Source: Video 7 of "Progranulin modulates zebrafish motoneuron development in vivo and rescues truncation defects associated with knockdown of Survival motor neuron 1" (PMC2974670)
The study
The authors lower or raise the level of progranulin, a secreted growth factor, in zebrafish embryos by injecting antisense morpholinos, mRNA or both at the 1- to 2-cell stage. They then examine the primary motor neurons of the spinal cord and test how the embryos respond to touch and swim.

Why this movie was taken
It is one of a set of touch-evoked swimming tests comparing wild-type, knockdown, co-injected and over-expressing embryos. The embryos here belong to the over-expression group, made with zebrafish progranulin-A (zfPGRN-A) mRNA (100 pg per embryo in the methods), with no morpholino mentioned. They are filmed at 48 hours post fertilisation. The picture is a single greyscale view of several whole embryos in a dish, with no fluorescent marker or label. The paper does not state the frame rate, and no clock or scale bar is visible in the frames supplied.

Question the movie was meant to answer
How do embryos given extra zfPGRN-A behave when touched, and does their swimming differ from that of wild-type embryos?

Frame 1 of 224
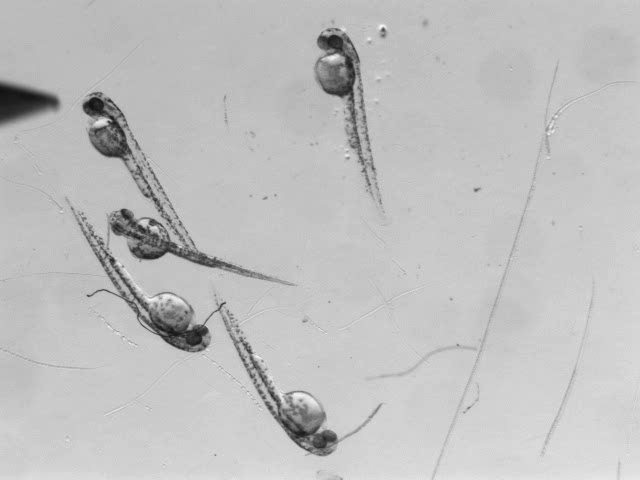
Five zebrafish embryos, free of their chorions, lie apparently at rest with a touch circuit ready to be tested. At 48 hours, a touch to the head normally excites trigeminal sensory neurons, and a touch to the trunk or tail excites Rohon-Beard neurons. These drive hindbrain reticulospinal cells, including the Mauthner neurons, and spinal interneurons. Primary motor neurons then fire the segmental trunk muscles, first on one side as an escape bend, then alternately as swimming. Progranulin is secreted, and the injected mRNA would be translated throughout the early embryo, so excess protein could affect any of these parts. The test reads only their combined output.

The embryos look grossly well formed: their trunks and tails are straight, their eyes and melanophores are pigmented, and they still carry a large yolk with its extension. Overexpression has therefore not visibly deformed the body that must swim. Most lie on their sides and one shows its back, which is ordinary for resting embryos before the swim bladder inflates. The sharp, uncurled bodies suggest quiet muscle, though one frame cannot prove stillness. The probe tip is close to one embryo's head but not visibly touching it, so a contact there would probably recruit the trigeminal route.

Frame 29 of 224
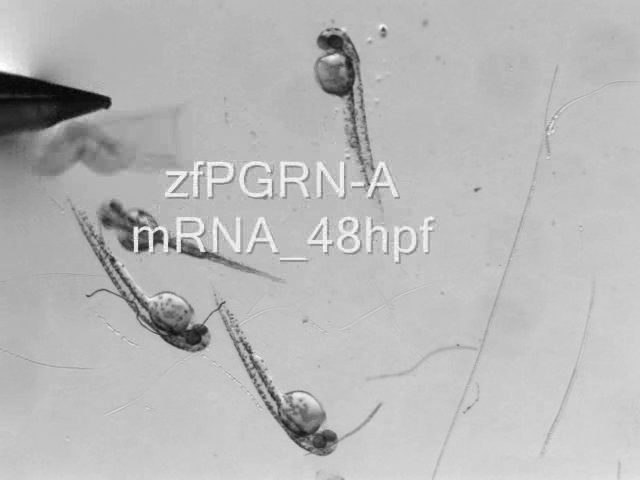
The touched embryo has fired its escape circuit, so extra zfPGRN-A has not blocked the path from head skin to trunk muscle. The probe overlapped its head for about a dozen frames while the body stayed straight. Then, from one new picture to the next, the embryo went from its straight resting posture to a strongly bent smear beside the probe. Contact at the head probably excited trigeminal endings, which drove hindbrain reticulospinal cells and, through spinal motor neurons, strong trunk contraction. In wild-type embryos this takes milliseconds. Here each picture is stored twice and motion blur hides the first bend's side and any alternation, and overlap in the view does not fix the moment of contact, so latency cannot be read.

The neighbour whose tail lay across the touched embryo's tail has shifted slightly and blurred, yet its trunk stays straight, so it was probably pushed by the departing body or its wake. The other three embryos remain still, which fits a response to local touch rather than spontaneous activity.

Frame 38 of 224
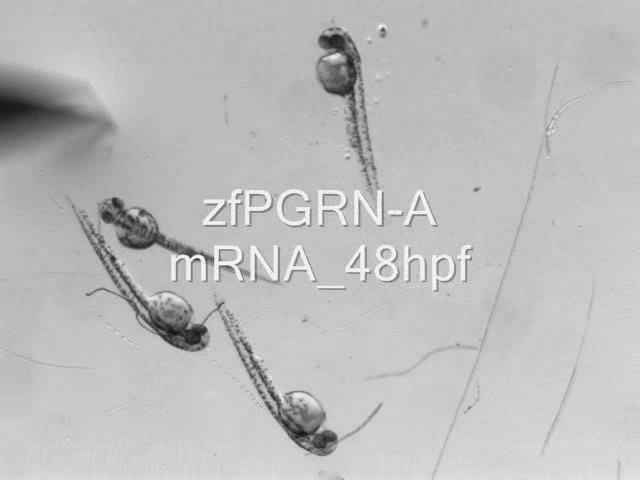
The touched embryo turns its escape bend into propulsion: in the next new picture only a faint streak remains at the edge of view, under the probe, and then the animal is gone. It had less than a body length to cover, so one forceful bend and its return stroke could have carried it out; sustained swimming is likely but not shown. In wild-type embryos of this age, spinal excitatory interneurons drive motor neurons while commissural inhibition alternates the two sides, and the tail beats push the body forward. That circuit is probably working here despite extra zfPGRN-A, although the frames do not resolve the beats. Swim duration and distance are lost once the embryo leaves, so a subtle difference from wild type cannot be excluded.

The jostled neighbour is sharp and straight again almost at once and stays in place, which supports passive displacement: the disturbance did not trigger a sustained swim of its own. The other three remain at rest. The probe withdraws and is now moving back in, but it has not visibly touched another embryo.

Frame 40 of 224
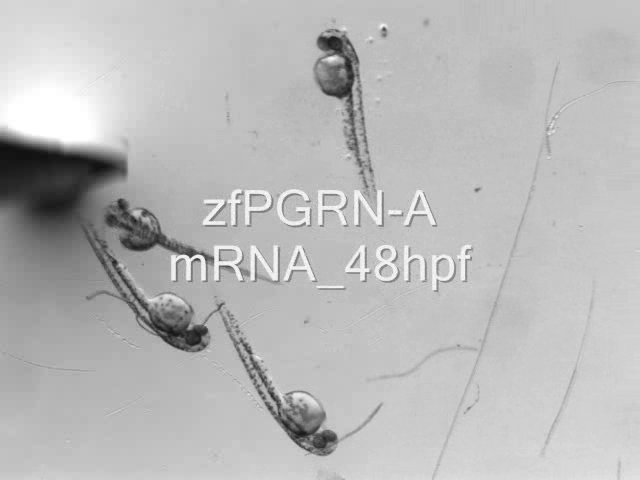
The remaining embryos hold back their escape circuits as a second stimulus comes in: none shows a strong bend or leaves its place. The probe has come down beside two embryos, close to the head of the one showing its back and over or beside the tail tip of its neighbour. A head contact would recruit the trigeminal route, a tail contact Rohon-Beard neurons, but neither contact can be confirmed.

The back-up embryo's head has swung slightly away from the probe and blurred, while its yolk and trunk have hardly moved. This is probably water pushed by the probe, perhaps with some refraction at the disturbed surface, although the very start of a response cannot be excluded. The distant embryo has also shifted a little with its trunk straight, which favours passive movement. Flow this weak apparently does not trigger escape, so extra zfPGRN-A has not visibly made these animals hyper-responsive.

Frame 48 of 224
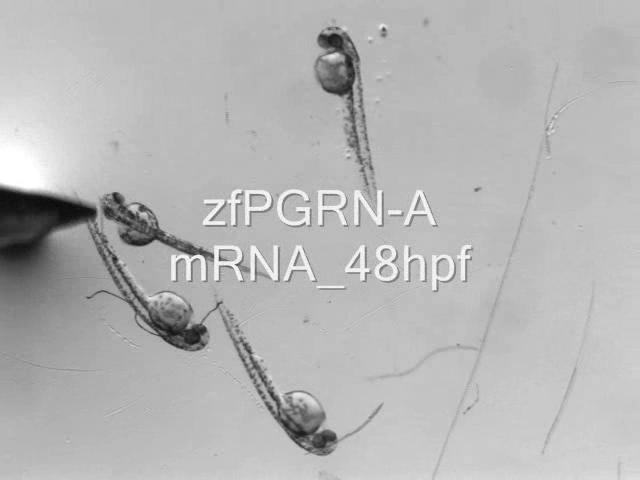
No escape has been triggered yet, although the probe tip briefly meets the edge of the back-up embryo's head beside one eye before settling between that head and the tail tip of its neighbour. At that moment the whole back-up embryo blurs and shifts a little, then lies sharp and straight again. Its earlier head swing was therefore probably passive too, because an escape bend normally develops within milliseconds and none has followed over eight frames. Head, yolk and trunk move together, as expected if the probe or moving water nudges a relaxed body.

The probe now overlaps the neighbour's tail tip, perhaps pressing on its fin fold, where Rohon-Beard endings would sense touch. That embryo's trunk has not contracted. Contact at either site may be absent or too light to reach firing threshold, or the response may still be to come, so this is not evidence of reduced sensitivity from extra zfPGRN-A. The two more distant embryos remain at rest, with no sign of spontaneous overactivity.

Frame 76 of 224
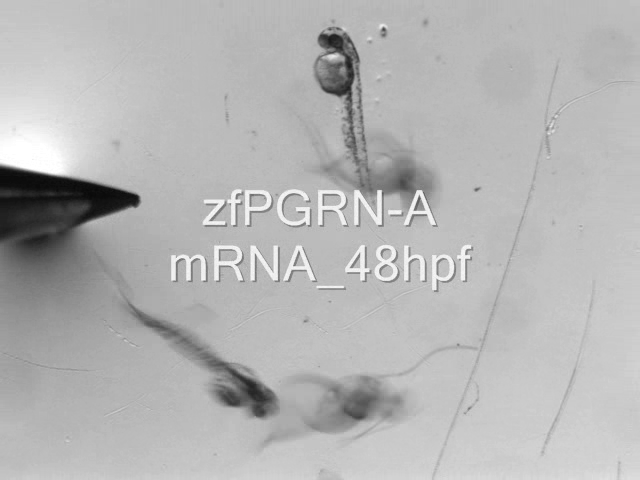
One embryo's escape sets off a chain: three of the four remaining embryos swim, one after another. The probe overlapped the back-up embryo's head for many frames without a bend. Its head and yolk then blur, and in the next new picture its head has been thrown away from the probe, its trunk is sharply bent and its tail sweeps across the neighbour's tail. Trigeminal endings probably started this escape through reticulospinal cells.

The neighbour first blurs in that same picture, so the striking tail may have excited its Rohon-Beard endings; the probe had lain over its tail tip for many frames without effect. It then shoots forward headfirst, its own tail caught in two spread positions, and runs across the trunk of the third embryo, which is still in its resting place. Only after this collision does the third embryo leave. The order therefore favours body contact as the trigger, although wake and a late push by the probe remain possible.

The first of the three now passes across the distant embryo's tail, yet that animal stays straight and still, so contact or wake does not always recruit. Extra zfPGRN-A leaves vigorous escape possible, but without wild-type embryos here, neither normal vigour nor heightened sensitivity can be judged.

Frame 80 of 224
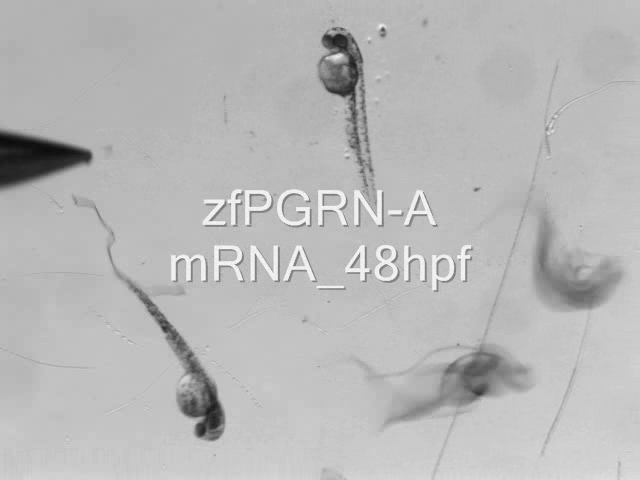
Two embryos keep their swimming circuits running while a third has already stopped. The embryo set off by the collision is probably the one advancing headfirst with its tail in two spread positions on opposite sides of the body. That pattern fits alternating left-right contractions, in which spinal motor neurons on each side probably fire in turn under commissural inhibition. The first escaper has cleared the resting embryo's tail by about a body length and is now strongly curved, either in a large stroke or a turn. Every picture is stored twice, so beat frequency and side-to-side timing cannot be measured.

The embryo nearest the probe, probably the neighbour that ran into the third, has stopped advancing and been carried back and sideways by about a third of a body length, perhaps by recoil or the others' wake. Its trunk and tail are sharp and straight, so its spinal drive has probably fallen, although a pause between strokes is possible. The kinked thread at its tail tip is the loose fibre that lay across it at rest, not a bent tail. The distant embryo has still not responded. Unequal bouts may reflect unequal stimulation, so they are not evidence of a zfPGRN-A effect.

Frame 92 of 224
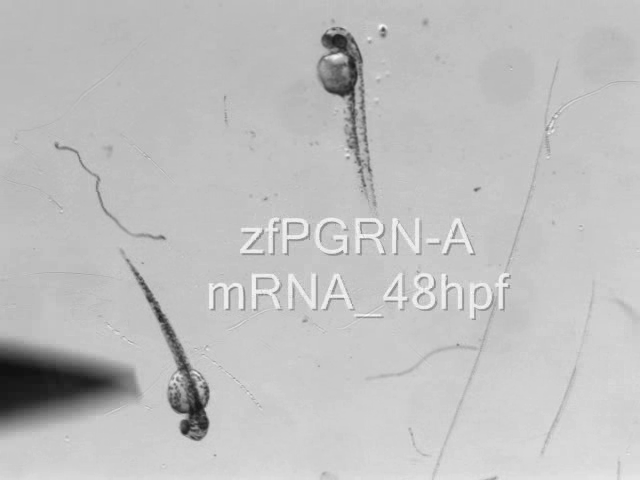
Two embryos sustain propulsion until they leave the view, while the one near the probe has ended its bout and lies relaxed. The strongly curved swimmer goes first, within about four frames. The other takes roughly twelve, still moving headfirst with its tail in two positions on either side of the body. Its spinal circuit is therefore probably still driving rhythmic, alternating strokes. It passes over a thread that was already stationary on the dish, but the spread tail positions persist beyond that thread, so the evidence for alternation holds.

The embryo near the probe shows a straight, tapering tail, with the loose fibre now clear of its tip. It rolls slowly from its side toward back-up without bending. This is probably settling or water flow, though weak righting is possible. The defocused probe passes its tail toward its yolk without triggering escape, probably without contact. The distant embryo remains at rest.

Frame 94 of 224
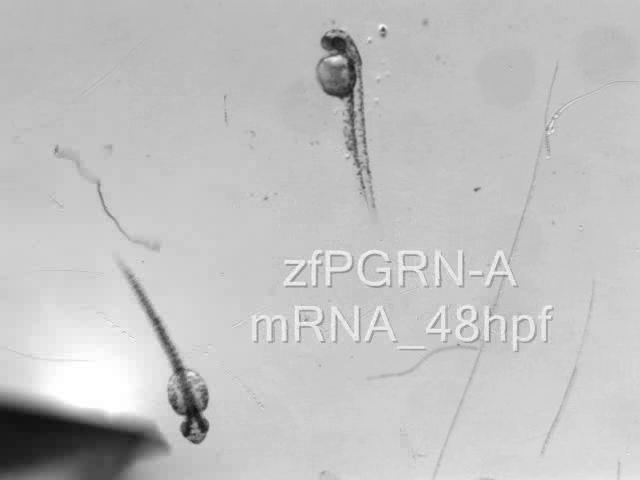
The embryo near the probe is still not firing its escape circuit, although the stimulus has come closer to its head. The probe seems to have just broken the water surface, since a bright meniscus appears beside it, and its tip now lies just short of the head without visibly touching it. That supports the earlier reading that the probe passed above this animal without contact.

The embryo finishes its roll abruptly, in a single frame step, and now lies back-up with both eyes showing symmetrically. Its trunk stays straight and its tail only shifts and blurs. The inert fibre beyond the tail blurs at the same moment and the distant embryo shifts slightly, so the disturbed water probably pushed all three, with some refraction added. A vestibular righting response remains possible but is not needed to explain the roll.

Without confirmed contact, this lack of response says nothing about how extra zfPGRN-A affects touch sensitivity.

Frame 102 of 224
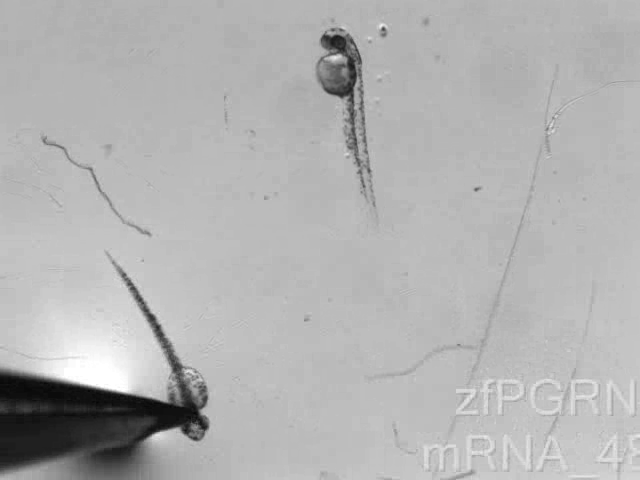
The embryo under the probe still withholds its escape response, although the stimulus now lies over the back of its head. The probe first passes just ahead of the snout, then swings onto the side of the head and ends across the junction between head and yolk. It looks sharper than before, so it is probably nearer the embryo's depth. Trigeminal endings in the head skin could be touched here, but the trunk shows no bend and the head is not visibly pushed, so the probe may still be just above the skin.

The tail swings slightly sideways and the inert fibre beyond it shifts the same way, so moving water explains this better than muscle contraction. The embryo stays back-up after its roll. Both earlier escapes also followed several frames of overlap, so a response may still come. Brief habituation after its recent bout is possible, but untested. The distant embryo remains at rest, and nothing here reveals a zfPGRN-A effect on sensitivity.

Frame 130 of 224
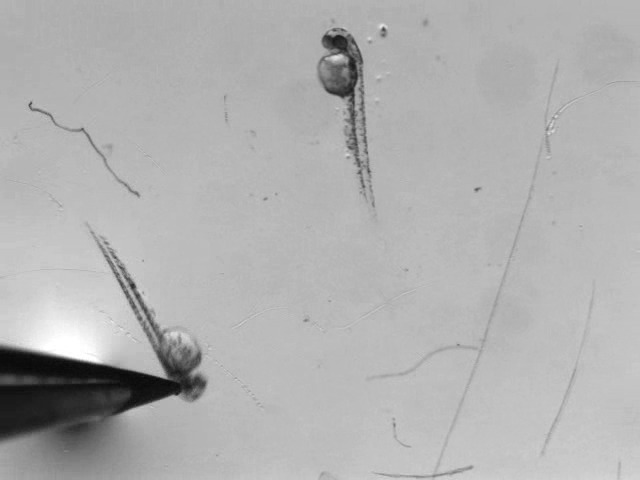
The embryo under the probe still does not escape, although the stimulus has probably become real contact. Within two new pictures it rolls from back-up onto its side, presenting one flank and both edges of its trunk, while the tip lies across the head and yolk. As it rolls, the tail sweeps sideways and the trunk bows gently for one picture, then straightens. A weak twitch could do this, but a body pushed at the head with its tail lagging in the water is enough, and no C-shaped bend or departure follows. The tip then repeatedly meets the back of the head, and the body swings with its trunk straight, so the animal is probably being pushed, not contracting one side. The fibre beyond the tail drifts the same way, so moving water also contributes. Losing the back-up posture so readily weakens vestibular righting as the cause of the earlier roll.

The head and yolk now blur while the tail stays fairly sharp. A similar blur came and went earlier without a bend, so this is probably another nudge, though an escape could be starting. Slow pressure may excite trigeminal endings too weakly, or the circuit may be briefly habituated, as happens with repeated head stimuli in larvae of 3-4 days (PMC6449028); neither isolates a zfPGRN-A effect. The distant embryo stays at rest.

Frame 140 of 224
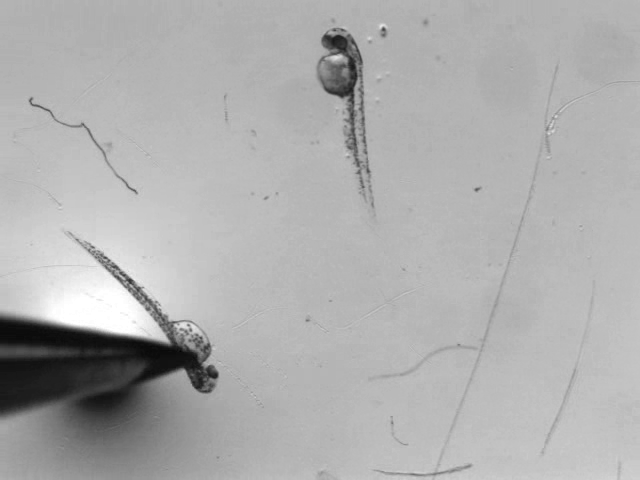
The touched embryo still does not launch an escape, so the head and yolk blur in the last note was a nudge, or a twitch too weak to spread. The head and yolk sharpen within about two frames in nearly the same place, with no C-shaped bend. The body then pivots slowly, head away from the probe and tail the opposite way, as expected when a relaxed animal is pushed near one end.

It also rolls partway toward back-up. The two pigmented trunk edges merge into one speckled band, and melanophores show over the yolk. The trunk takes on a shallow bow, which could be passive bending, the roll bringing a natural curve into view, or weak one-sided muscle tone. It is too slow and slight for a Mauthner-type bend.

The tip now crosses the head-yolk junction but is less sharp, so it may be lifting clear. Sustained pressure may be a poor trigger compared with a sharp tap; reduced sensitivity from extra zfPGRN-A cannot be inferred. The distant embryo remains at rest.

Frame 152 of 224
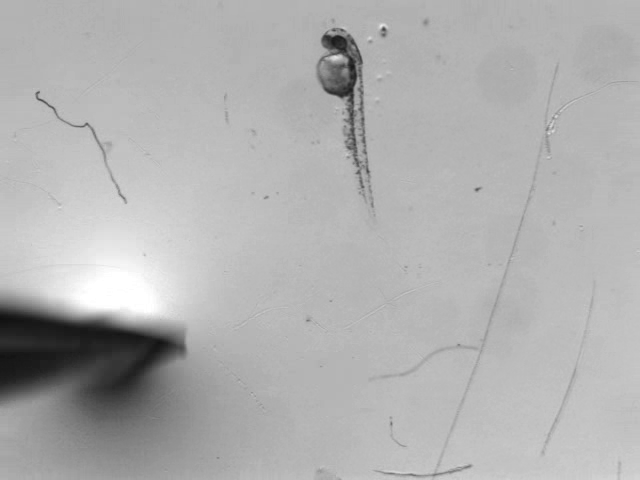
The touched embryo finally fires its escape circuit, so the long quiet spell was not a loss of response. It still lies nearly straight under the probe, then in the next new picture a faint, broad loop of bent body appears on the side away from the probe shaft, beside a fading image of its resting posture. Exposure or frame blending has caught both, so the bend formed too fast to resolve, unlike the slow pivots before it. That suits a C-shaped start, probably driven by trigeminal endings through Mauthner or related reticulospinal cells.

One picture later it has turned sharply and is a smear alongside the probe shaft, head and yolk apparently leading and a curved tail trailing near the tip. It then slips behind or under the shaft and is no longer seen, so propulsion followed the turn, although tail beats, bout length and where it stops are hidden by the probe.

The tip advanced slightly and sharpened just before, so a firmer jab may have crossed threshold. The distant embryo stays still. Extra zfPGRN-A has not abolished escape here, but sensitivity relative to wild type remains unmeasured.

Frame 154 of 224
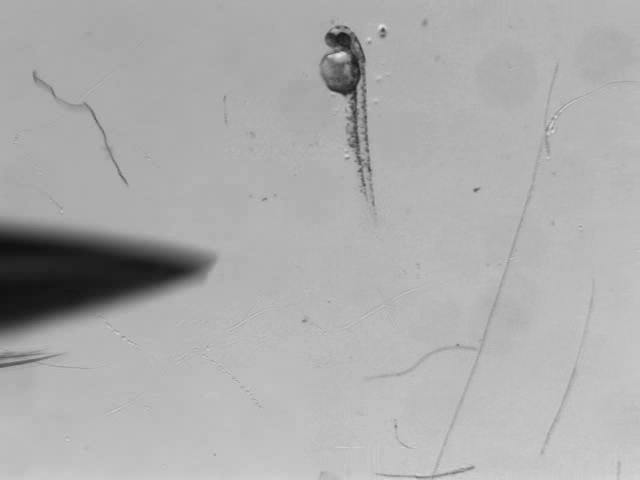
The distant embryo keeps its escape circuit silent through another water disturbance. As the probe breaks free of the surface and its bright meniscus disappears, this embryo shifts only slightly, with its trunk and tail still straight. The inert fibre nearer the probe shifts further and blurs in the same step, while debris elsewhere moves little. Water drawn by the withdrawing probe, with some refraction, therefore explains the movement better than muscle contraction. Such weak flow is probably below escape threshold, so extra zfPGRN-A again produces no visible over-reaction here.

The embryo that just escaped may not have gone far. The lifting probe uncovers tapering dark streaks at the edge of view, which could be its tail caught in several positions or simply fibres; no head, yolk or clear pigment pattern settles this. How far it swam therefore remains unknown.

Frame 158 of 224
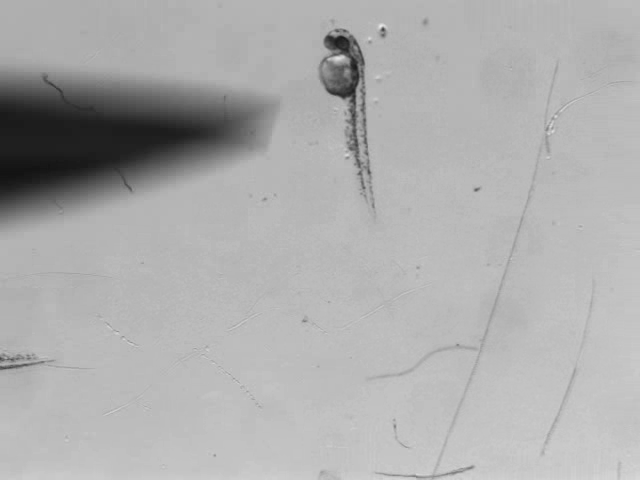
One embryo that swam has probably come to rest with only its tail still in view. The streaks uncovered at the edge of the field now sharpen into a single tapering tail with a row of melanophores, which rules out loose fibres as the main explanation. They spread over several positions at first and merge into one within about two frames. This fits a last tail beat as spinal motor neuron drive faded, although passive settling or water drawn by the probe could also do it. It is probably the embryo that just escaped, halted a short way off, but an earlier leaver cannot be excluded, so bout length stays unmeasured.

The last untested embryo remains at rest as the probe, less sharp and so probably lifted, swings toward its head and yolk. Its small shift leaves the trunk straight, and the inert fibre also moves, so this is probably water flow or refraction. No touch is visible yet, so its silence says nothing about extra zfPGRN-A.

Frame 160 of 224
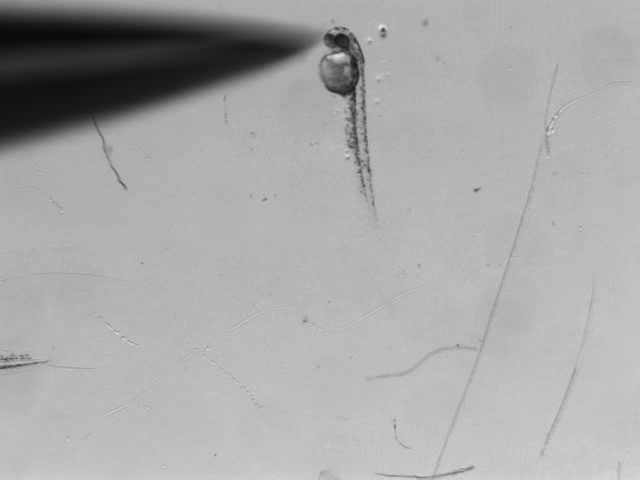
The last untested embryo is still quiet while the stimulus swings in over its head, probably still in the air above it. In one step the tip moves from beside the trunk to the front of the head and appears to meet the snout beside the eye. The probe is defocused, however, and has neither the bright meniscus nor the shadow seen when it entered the water earlier. Trigeminal endings in this skin would be the likely sensors of a touch, but the head is not visibly pushed and contact is unlikely.

Head and yolk shift only very slightly, with the trunk straight and no sign of a C-bend. Settling water or refraction explains this better than muscle contraction. With no touch established, this silence cannot indicate low sensitivity from extra zfPGRN-A.

The tail at the edge of view stays sharp and retreats only slightly, without spreading into several positions. That supports the embryo having stopped swimming and now drifting passively.

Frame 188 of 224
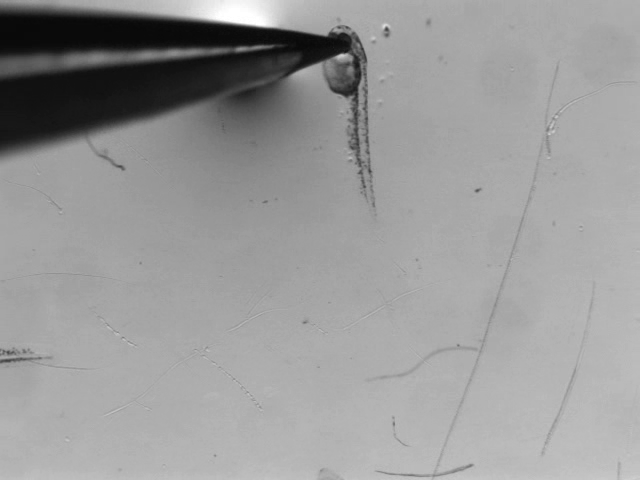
The last untested embryo keeps its escape circuit silent even as the stimulus enters its water and comes onto its head. The probe first sweeps across the head without moving it, then a dark meniscus shadow and bright glare appear, so the tip has probably only now broken the surface. The yolk briefly looks flattened but is round again once the tip draws back, which suggests refraction more than squeezing.

After a pause just in front of the snout, the sharper tip now overlaps the head near the eye, where trigeminal endings could be touched. The trunk remains straight and the head barely shifts. The loose fibre near the probe drifts and changes shape, so water is moving, but this flow apparently stays below escape threshold. The contact, if real, is too recent to judge touch sensitivity under extra zfPGRN-A.

The embryo with only its tail in view drifts slightly, without visible beats.

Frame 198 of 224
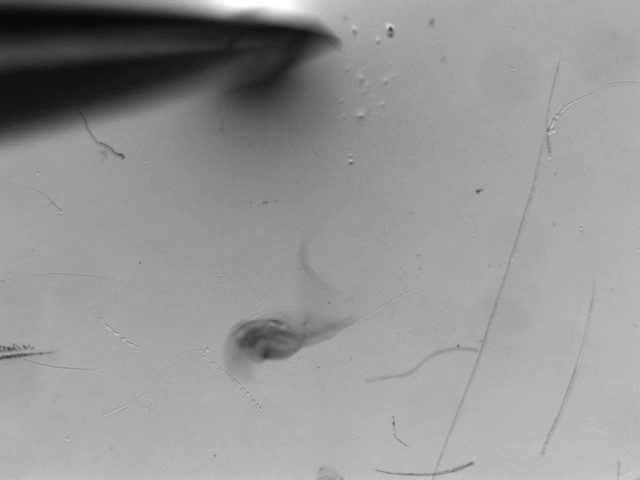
The last untested embryo fires its escape circuit, so its earlier silence did not reflect an inability to respond. It stays straight under the probe at first, then within about two frames it blurs into a bent shape beside the tip. By the next pictures it has reversed its heading, with the head and yolk now leading away from the probe. A reversal this fast suits a large C-shaped turn, probably driven by trigeminal endings through Mauthner or related reticulospinal cells, although the bend itself is not resolved.

Propulsion follows at once: the embryo travels more than a body length headfirst, then veers to a new course. Its tail is caught in two separate positions, which fits large alternating strokes, though the turn or frame blending could also spread it. The embryo at the edge of view stays at rest despite this swimmer.

All five embryos have now moved vigorously at least once. Extra zfPGRN-A therefore leaves the escape and swimming machinery working, but threshold and speed relative to wild type remain unmeasured.

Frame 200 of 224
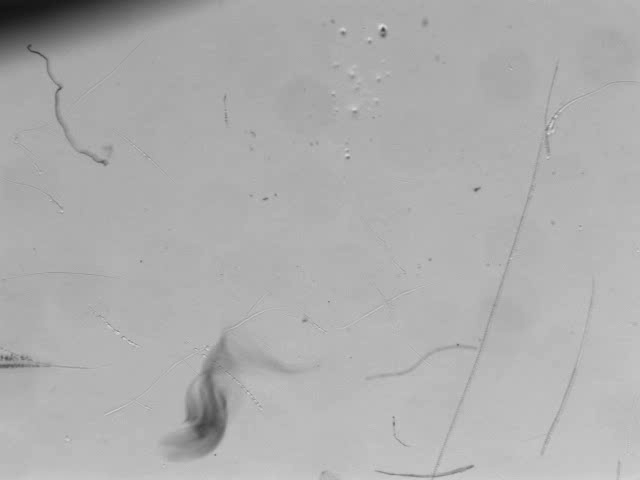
The last-touched embryo keeps its swimming circuit running after the stimulus has gone. The probe has left the water and is almost out of view, yet in the only new picture the head and yolk have advanced by roughly half a body length, continuing the turn onto a new course. In wild-type embryos, a brief touch starts spinal excitatory interneurons that then sustain motor neuron firing without further input, and that is probably happening here.

The embryo appears S-shaped: the head swings to one side while the tail sweeps the other way behind a steep trunk bend. Opposite bends along one body suggest contraction passing tailward with the two sides out of phase, although blur during the exposure could combine successive postures. The blurred head shows strong yaw, so large strokes are still turning the animal. Extra zfPGRN-A therefore permits continued swimming, but beat frequency and speed remain unreadable.

The embryo at the edge of view shifts slightly without visible beats, probably moved by water.

